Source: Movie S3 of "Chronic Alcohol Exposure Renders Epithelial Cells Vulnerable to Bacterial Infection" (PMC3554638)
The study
The authors grow Caco-2 human intestinal epithelial cells with 0.2% ethanol (EtOH) or 0.2% water (control) added daily for about two months, then test how confluent monolayers, intact or scratch-wounded, behave with and without pathogenic bacteria.

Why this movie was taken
It belongs to the wound model. Confluent monolayers were scraped with a plastic pipette tip to make a linear, cell-free wound, washed, and infected with Pseudomonas aeruginosa (strain PAK) at about 5 bacteria per cell. Left panel: control cells. Right panel: EtOH cells. Both are infected. Images are greyscale transmitted light (DIC according to the methods), with no fluorescent marker. One image was taken every 15 min; the printed clock runs from 0 to about 25 h (read as hours:minutes:seconds). There is no scale bar; the movie caption gives 200× magnification, but the methods give 100× for wound assays.

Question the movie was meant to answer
During infection, what happens over time to the wound and to the cell sheets bordering it, and does this differ between control and ethanol-treated cells?

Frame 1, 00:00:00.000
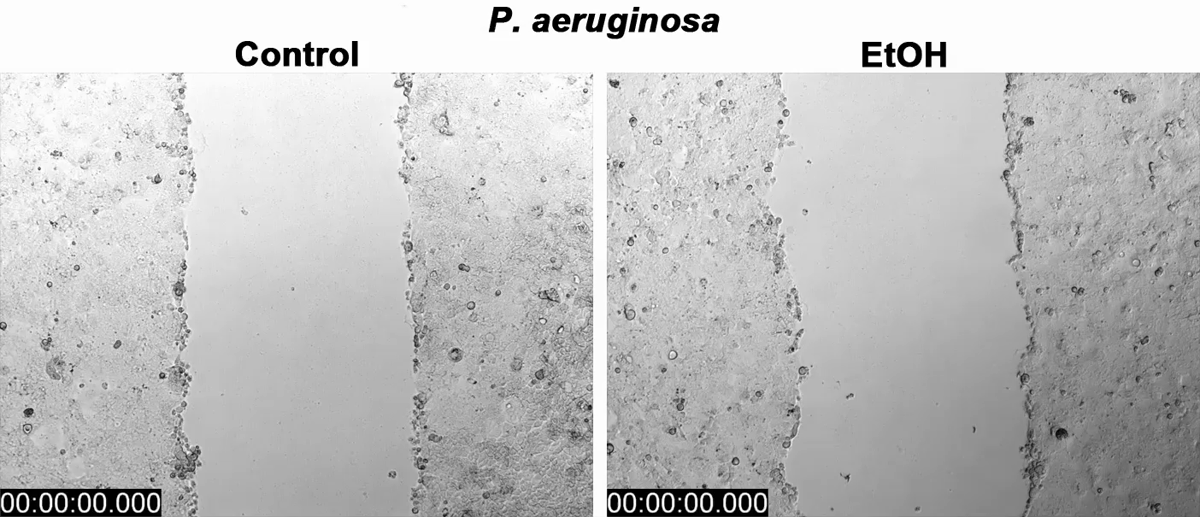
Caco-2 cells form an enterocyte-like epithelium, in which tight and adherens junctions bind neighbours into a barrier while integrin adhesions hold the sheet to its substrate. When such a sheet is cut, the border cells normally extend Rac-driven lamellipodia and pull their followers into the gap, a rapid repair called restitution that needs no cell division. Here the repair must compete with *P. aeruginosa*. In other epithelia this pathogen favours wound edges, where basolateral surfaces lie exposed, and its type III toxins (ExoS and ExoT in PAK) disable Rho-family GTPases, collapse actin and can kill cells. The experiment asks whether two months of ethanol shifts that balance, perhaps by weakening junctions or adhesion.

At time zero both epithelia are freshly injured but otherwise continuous. The sheets are confluent right up to the cut, and the gaps are similarly wide and nearly cell-free, so neither condition starts with an obvious advantage. Rounded, clumped cells line the margins, probably torn or loosened by the pipette tip, and no broad lamellipodia are resolved along the ethanol-treated edge in the close-up. Scattered round bodies over both sheets are probably shed or dying cells, present too early to attribute to infection. Individual bacteria cannot be made out at this magnification.

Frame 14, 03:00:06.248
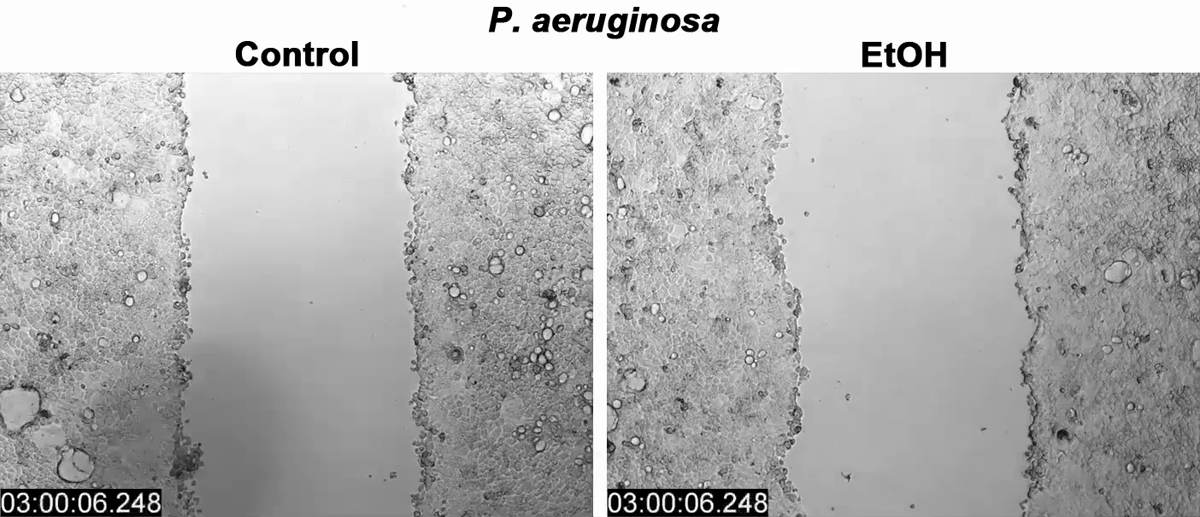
Neither epithelium has begun to repair. The wound borders hold their starting positions until about 2¾ h, with the same clumped cells along them and no advancing lamellipodia; by 3 h each gap is only 1–2% wider, the first hint of retreat. The sheets behind them change more. Between about 1¼ and 2¼ h, cell outlines sharpen into a cobblestone, first in the control and last in one ethanol sheet. Uninfected sheets in this study sharpen in the same way, only later, so this need not be damage; cells probably become taller or rounder, although focus could add to it.

Over the same period, clear spaces with dark, curved rims inflate away from the wound. In the control, many small ones appear in one sheet, the first by about 1 h, and two large ones form in the other. The ethanol-treated sheets show fewer, including a large one by 3 h. They are probably domes, where cells lift off the plastic as transported fluid collects beneath them, which requires working pumps and reasonably tight junctions. Uninfected Caco-2 sheets in this study also form them. Vacuoles remain possible. So far neither sheet shows clear failure, and ethanol cells do not look more fragile.

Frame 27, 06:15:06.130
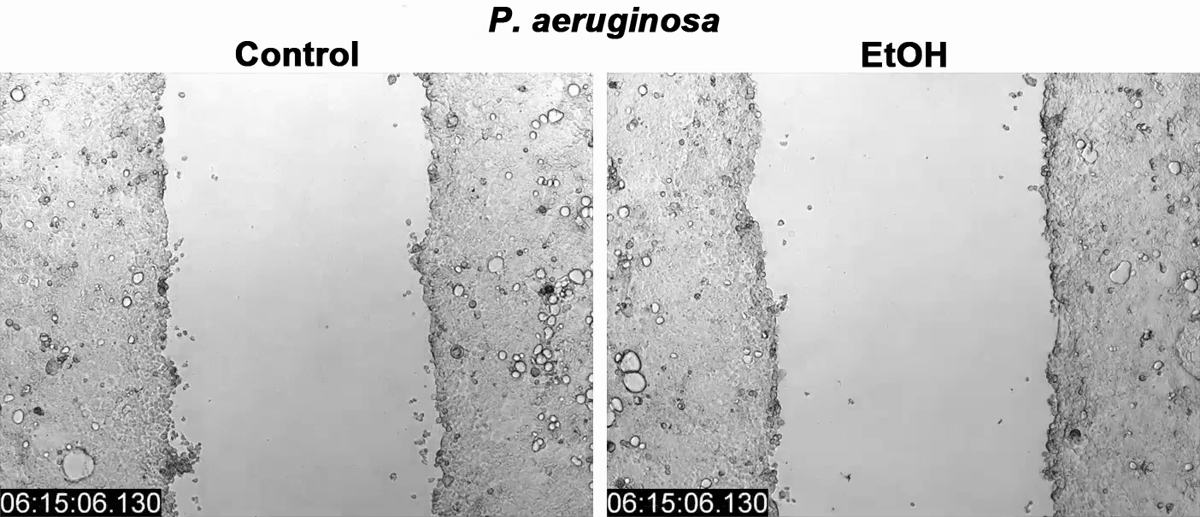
Instead of closing, both wounds widen. From about 3 h the border cells draw steadily back into their own sheets, and by 6¼ h the gap is roughly 15% wider in the control and 23% wider in the ethanol culture, where both borders retreat faster. Landmarks deeper in the sheets barely move, so the retraction is concentrated in the marginal rows, which compact into a dense rim, clearest in the ethanol sheets. Border cells probably lose substrate grip while actomyosin tension still pulls on them. In other epithelia, *P. aeruginosa* lectin LecB strips integrins from wound-edge cells and blocks repair (PMC7064779); toxins or proteases could also weaken grip. Tension from the cut alone is a poor explanation, because this study's uninfected wounds narrow over the same hours. The control edge leaves rounded single cells stranded in the gap, which shows that some cell–cell contacts fail as the sheet recoils. These are not pioneers, because the sheet withdraws from them.

One large control space flattens between about 3½ and 4 h, loses its dark rim and then fills with cell texture instead of tearing wider, as expected of a fluid-filled dome that collapses.

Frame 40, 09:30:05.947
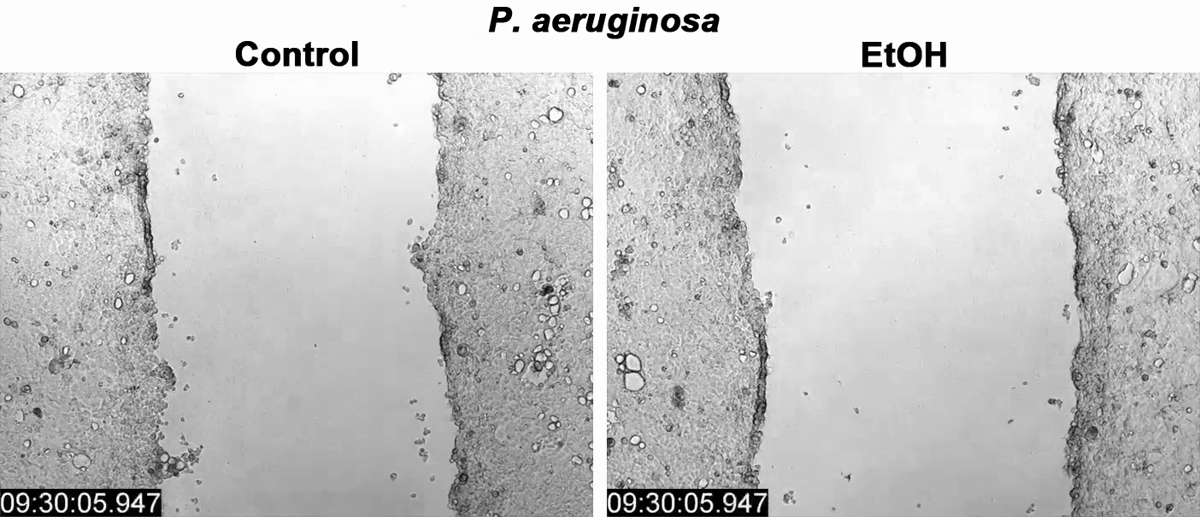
Both sheets keep recoiling, and their margins now appear to thicken or fold back. The gaps widen by roughly 11% in the control and 13% in the ethanol culture, where both borders withdraw. Landmarks deep in the sheets again barely shift, so the shortening remains marginal. From about 7¼ h, stretches of one border in each culture turn from ragged to smooth, dense bands, so this is no longer mainly an ethanol feature. Border cells probably stay joined while losing substrate grip, letting actomyosin tension straighten and roll the edge. An actin purse-string could also smooth it, but here the edge is moving outward.

Adhesion loss is uneven: one clump on the control margin holds its place while the edge on either side withdraws, and the ethanol edge leaves small clusters behind. Many clear spaces in the control shrink, and the second large one collapses by about 6½ h without tearing, strengthening the dome interpretation and suggesting falling fluid transport or leakier junctions. In this study's uninfected sheets, large domes persist or grow over these hours. The large ethanol pair persists. At about 9 h a different opening appears beside a cluster of domes in one control sheet: flat, ragged-edged and as smooth as the bare wound, probably the first true hole.

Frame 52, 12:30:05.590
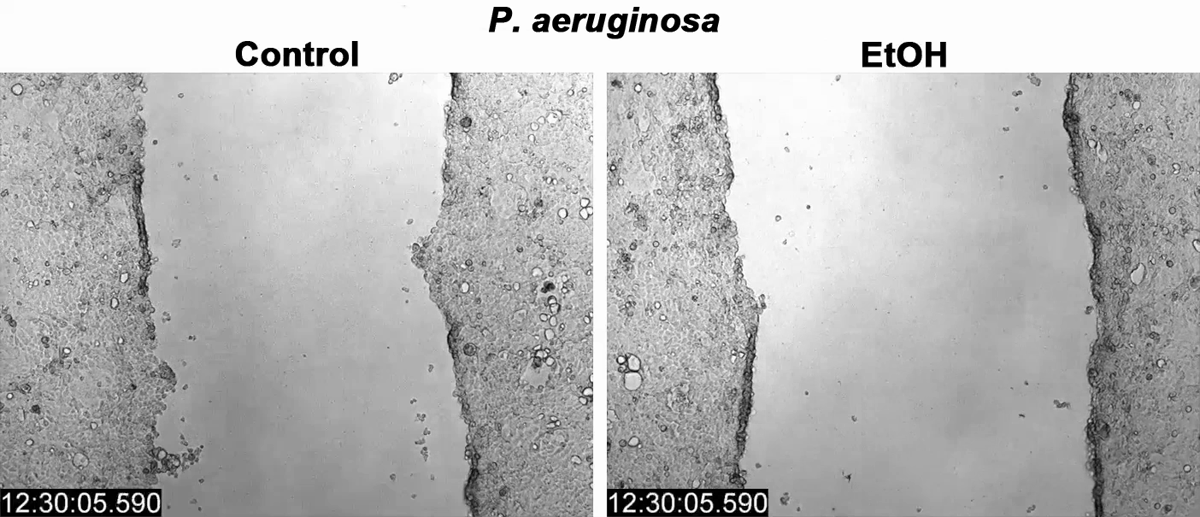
Both sheets continue to recoil, and neither sends cells forward to repair the wound. Stranded cells in the gap stay put and remain rounded, so the retreat is genuine border movement. The control gap widens by only about 4% and the ethanol gap by about 9%, so ethanol now pulls clearly ahead.

In the faster-moving ethanol sheet, a clear space behind the border is carried backward about two-thirds as far as the edge and narrows. Recoil there now reaches beyond the marginal rows, as expected if cells lose substrate grip while junctions still transmit tension. Its ragged border becomes a smoother, dense band, probably by compacting or rolling. The opposite control border also smooths in places, but its anchored clump and the sheet behind it hardly move, suggesting patches of surviving adhesion.

Another control clear space collapses without tearing, again favouring domes, but the flat, ragged opening beside the control dome cluster widens, as a true hole would. The large ethanol pair persists but shrinks slightly. Fine specks become more numerous in both gaps, with no such rise in the study's uninfected gaps; they may be bacterial clumps or shed debris, which cannot be told apart here. Toxin-driven loss of adhesion remains plausible but untested here.

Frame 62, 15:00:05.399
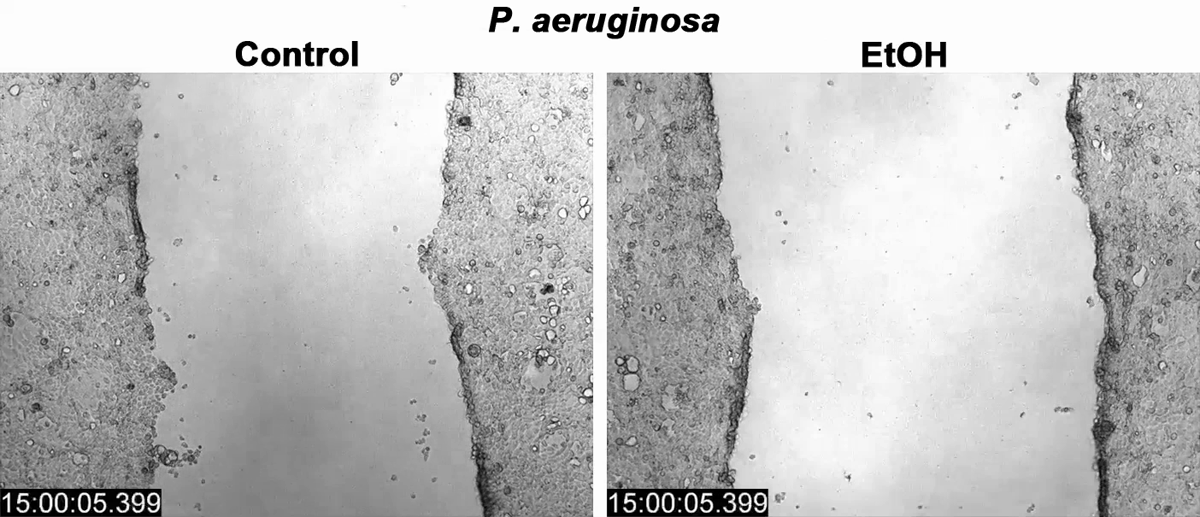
Both sheets are still recoiling, but more slowly. The control gap widens by only about 2% and the ethanol gap by about 3%, so ethanol keeps a small lead at most. Border tension may be nearly spent, or the compacted rim and better-attached cells behind it may be resisting further shortening.

The ethanol border that retreated less before now supplies more of the movement. Opposite it, the edge slows while parallel dark creases appear within and just behind its dense band, and the nearby clear space narrows. This fits marginal cells buckling and piling up under compression while their junctions hold.

In the control, the anchored clump slips back slightly and becomes less prominent, so even that adhesion is probably weakening or shedding cells. Several control clear spaces fade or shrink without becoming tears, still favouring domes. Separate from these, one ethanol sheet now opens two ragged, flat gaps near its dome pair, the larger around a clump of dark cells, and the control hole keeps its bare, scalloped outline. Cells there have probably rounded up and let go of their neighbours. Both sheets thus begin to lose continuity far from the wound. Neither edge advances, and most stranded cells remain rounded in place. Slowing is therefore not the start of repair.

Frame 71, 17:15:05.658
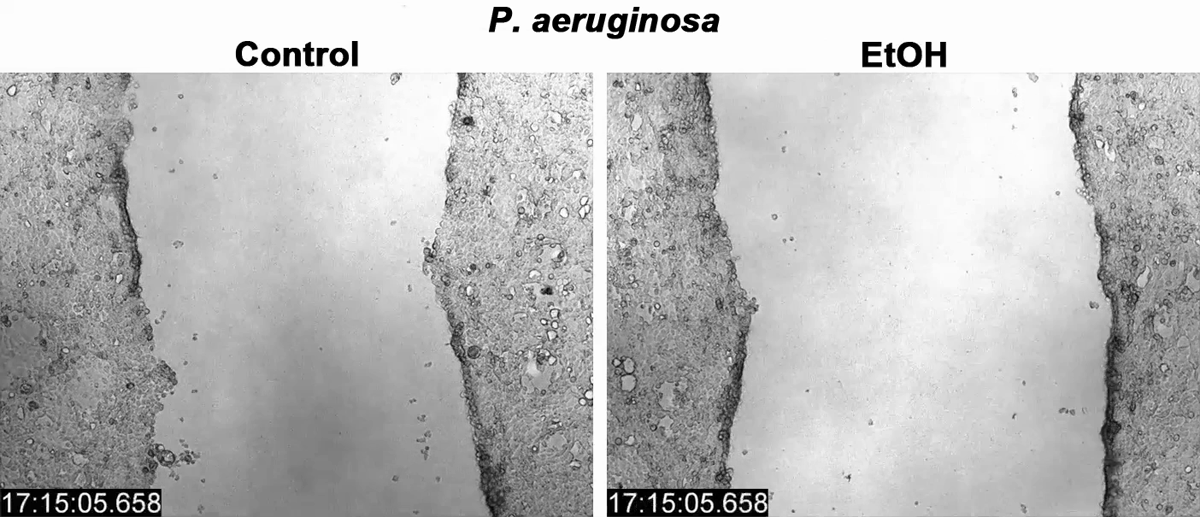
The two sheets are still recoiling slowly, and ethanol no longer has a clear lead in rate: both gaps widen by about 3%. Movement is patchy. In the control, a smooth, dense stretch of one border draws back most, while the ragged, clump-bearing part of the same edge holds its place. This supports uneven adhesion, with detached cells shortening together beside patches that still grip.

On the faster-moving ethanol border, the creased, uneven stretch straightens into a nearly continuous dense band as it retreats. The buckled rows have probably merged into one compact rim, still held together by junctions and contractile tension.

The openings within the sheets now behave in two ways. Several control domes shrink, and the ethanol pair shrinks slightly. The flat, ragged holes instead persist or grow: the larger ethanol one spreads around its dark clump, and a second bare patch becomes clear in the control sheet that holds the first. Failing cell contacts or adhesion would explain the growth, since a dome would deflate.

Cells left in the gap remain round. A few shift back and forth without spreading, so they are loosely attached or detached rather than crawling. There is still no repair.

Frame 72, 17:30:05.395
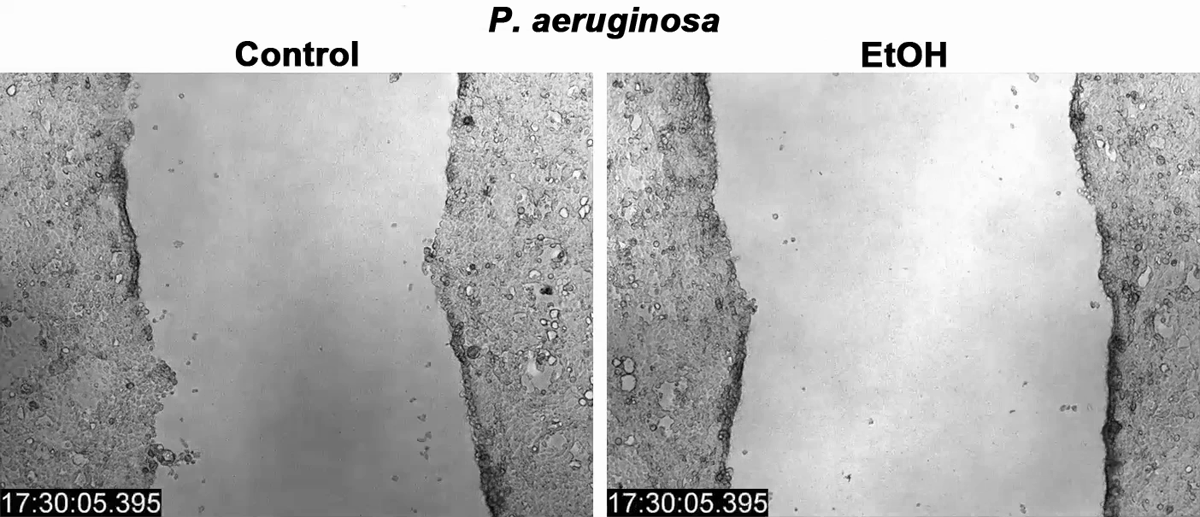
Neither epithelium visibly changes over this single 15-minute step. The borders of both sheets, including the clump on the control edge and the dense rims on the ethanol edges, hold their positions within frame-to-frame variation. At the slow recoil rate of the past few hours, that is expected, so it does not show that retraction has stopped. Border tension and the remaining adhesion are probably close to balance, with the compacted rims resisting further shortening.

The stranded cells in the control gap stay rounded and keep almost the same arrangement, with no spreading or directed crawling, so they still contribute nothing to repair. The domes and the ragged holes in both cultures also persist without obvious collapse or further tearing. The whole control field, sheets as well as gap, darkens by about a tenth in this one step, which is a change in lighting and not cells or bacteria filling the wound.

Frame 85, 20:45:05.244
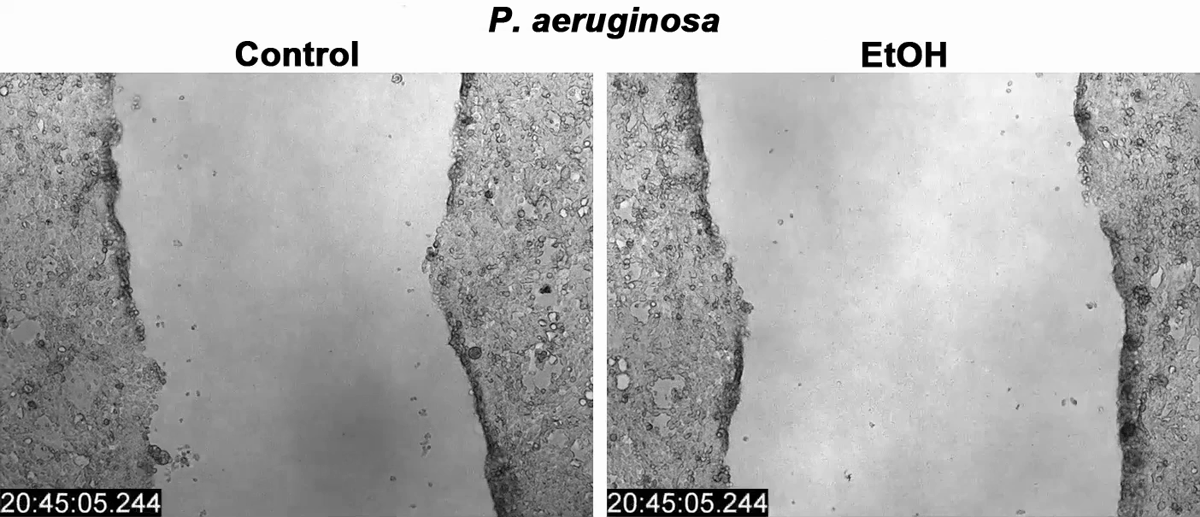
Both sheets keep recoiling, and loss of continuity away from the wound now spreads. The irregular, flat pale holes that were confined to one control sheet and one ethanol sheet are joined by new ones, including a clear one in the opposite control sheet, and the larger ethanol hole widens. Their interiors match bare substrate and small rounded cells line their edges, so cells there have probably detached or lost their junctions under tension. Round, sharply rimmed domes still sit beside some of them and shrink, so two processes are running: domes deflate, and holes tear open.

Each gap widens by roughly 4%, with no ethanol lead in rate. In one ethanol sheet, cells well behind the border now move back almost as far as the edge, so recoil is no longer only marginal. The formerly ragged upper part of one control border compacts into a dense band and the clump below it slips back, suggesting that its remaining adhesion is yielding. The faster ethanol border thickens into knots as it retreats, as expected if cells pile up while still joined. Stranded cells stay rounded and neither edge advances. This study's uninfected sheets show no such holes and keep closing, so infection is the likely driver, though the mechanism is not shown here.

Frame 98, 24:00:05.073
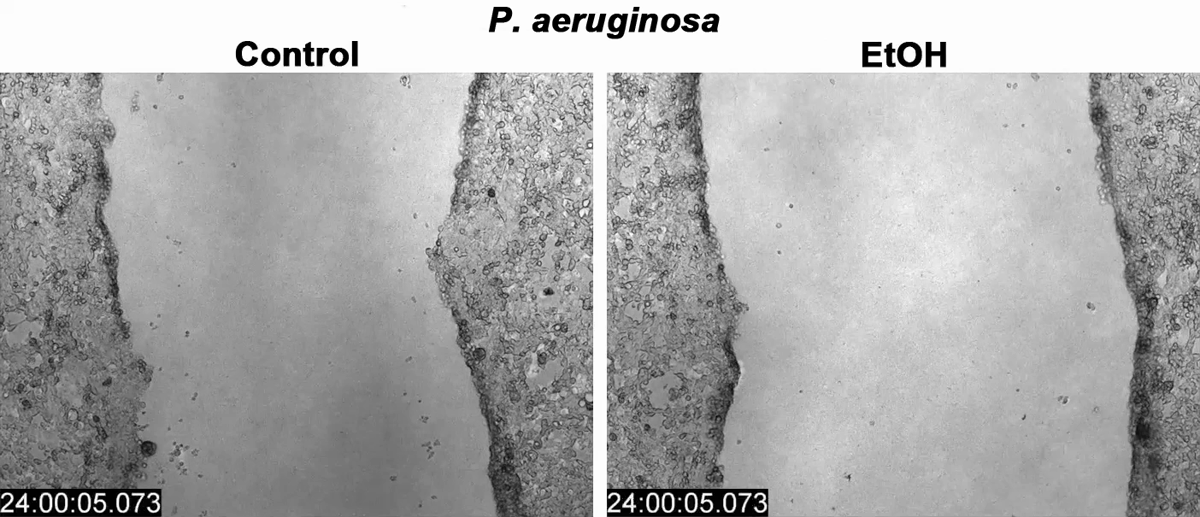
Both epithelia are now failing internally while their borders still recoil. Pale angular gaps between cells become steadily more conspicuous over this interval, most in the sheets bordering the faster-retreating side of each wound, and they persist. Cells there probably round up and lose neighbour contacts; the change is gradual, so a single focus shift does not explain it. Several round, sharply rimmed spaces in the control disappear. The ethanol dome pair also fades, while the separate ragged hole beside it stays open and broad, so domes deflate where holes endure.

The gaps widen unevenly, by about 6% in the control and 5% in the ethanol culture, so ethanol shows no lead. In the faster control sheet, cells deep behind the border now move back as far as the edge, which means adhesion is yielding well inside the sheet. The upper ethanol border, ragged until about 22¼ h, slips back and compacts into a dense band, as if residual adhesion gave way. The control clump condenses into a dark ball at the edge as the border withdraws around it, probably dying or detaching. Stranded cells remain rounded, and no border advances. Cell death is not shown here, but in this study's intact monolayers infected with the same strain, cells permeable to a death dye multiply after about 15 h with ethanol and about 18 h in the control, so death probably contributes.

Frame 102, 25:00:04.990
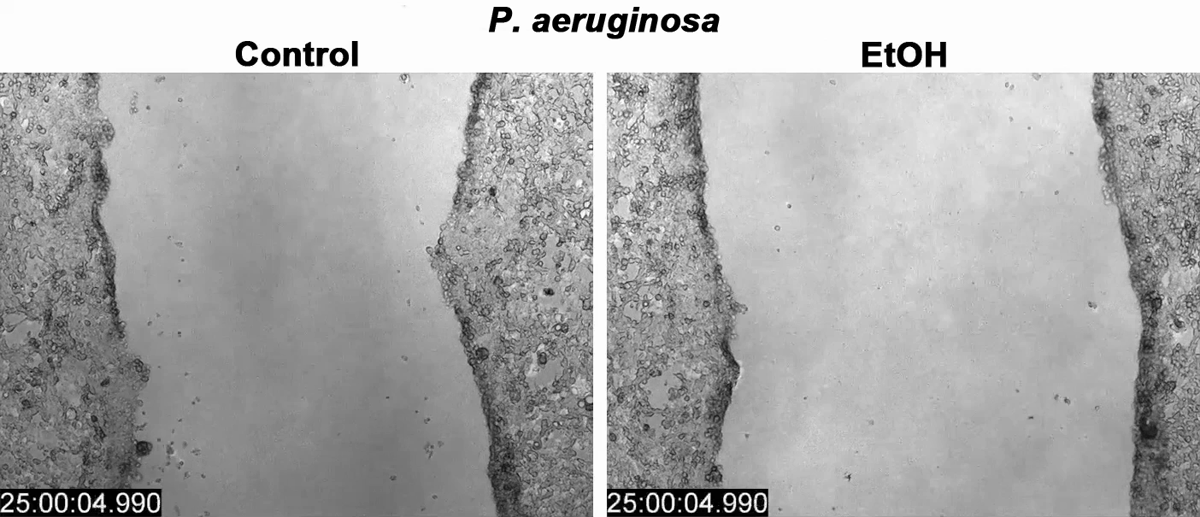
Both sheets are still recoiling at the end of the record, but only slightly: over this hour each gap widens by roughly 1–2%, with no reliable difference between control and ethanol. The movement remains patchy. The ethanol border that retreated faster earlier slips back along its lower stretch, and its dense rim carries a dark clump with it. A fringe of paler cells beside the upper rim barely moves, so a few cells probably still grip the substrate. In the control, the dark ball shifts back with its border and so remains attached, while the projecting edge opposite holds.

The angular gaps inside both sheets and the ragged holes persist without clear resealing. Stranded cells stay rounded, and small drifts look passive. After 25 h neither epithelium has mounted restitution: the control gap is about 55% wider than at the start and the ethanol gap almost 80% wider, a lead ethanol gained mainly in the first half. In this study's uninfected wounds, the gaps had narrowed by then to about 60% (control) and about half (ethanol) of their starting width. The failure therefore goes with infection, and ethanol alone does not cause it. Toxin-driven loss of adhesion and actin control remains plausible, but this movie does not identify the bacterial factor.

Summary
Caco-2 cells form a sheet that is held together by junctions, anchored by integrins and kept under actomyosin tension. A wound normally closes when border cells extend lamellipodia and pull followers forward. Here, neither infected epithelium did so in 25 h. The borders held for almost 3 h while clear spaces, most of them probably fluid-filled domes, inflated within the sheets. From about 3 h the border cells recoiled, and by 9½ h the gaps were about 27% (control) and 39% (ethanol) wider than at the start. Marginal cells compacted into dense rims, so they probably lost substrate grip while still joined and contractile. Many domes collapsed. From about 9 h in the control and 14–15 h in the ethanol culture, separate ragged holes opened within the sheets, then multiplied, and late in the record angular gaps between cells became widespread. Recoil slowed after about 12½ h but spread deeper into the sheets. By 25 h the gaps were about 55% and 80% wider. Toxin-driven loss of adhesion and actin control would fit, but was not tested here.

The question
During infection the wounds widen instead of closing, and the bordering sheets recoil, thicken at their margins and lose internal continuity. The frames at 0, 6¼, 9½, 15, 20¾ and 25 h show this clearly in both cultures. The ethanol wound widens more, a lead gained mainly between 3 and 12½ h, while later rates are similar. With one field per condition and patchy edges, the size of that difference is uncertain. The two cultures otherwise fail in the same way. This movie has no uninfected wounds, but the study's companion movie does: there both wounds narrow, to about 60% (control) and about half (ethanol) of their starting width by 25 h. So the retreat goes with infection, and ethanol turns from a faster repairer without bacteria into the wider wound with them.

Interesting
First, recoil starts only after almost 3 h, although cutting should release tension at once, and uninfected wounds do not recoil. Adhesion may therefore weaken progressively, perhaps as bacteria multiply or toxins act; in other epithelia the *P. aeruginosa* lectin LecB removes integrins from wound-edge cells (PMC7064779), and ExoS and ExoT disrupt actin (PMC6554286). The delay is clear; its cause is a guess. Compare bacteria lacking these factors, and blebbistatin, while imaging paxillin and bacteria.

Second, border cells retreat as a joined, thickening rim, while isolated patches hold. Junctions may outlast substrate adhesion, with local grip setting the wound's shape. I am fairly confident of the pattern, less so of the mechanism. Traction force microscopy with E-cadherin and integrin imaging, plus z-stacks for edge rolling, would test it.

Third, round clear spaces deflate, whereas ragged holes persist and grow, some beside dome clusters. In uninfected sheets domes persist and no such holes appear. Domes may deflate as transport or tight junctions fail, before cells separate; in intact infected monolayers of this study, death-dye uptake rises after about 15–18 h, earlier and more strongly with ethanol. My confidence is moderate, since vacuoles and focus remain possible. Confocal z-stacks, dextran leakage, transepithelial resistance and a death dye in wounded sheets would distinguish these.

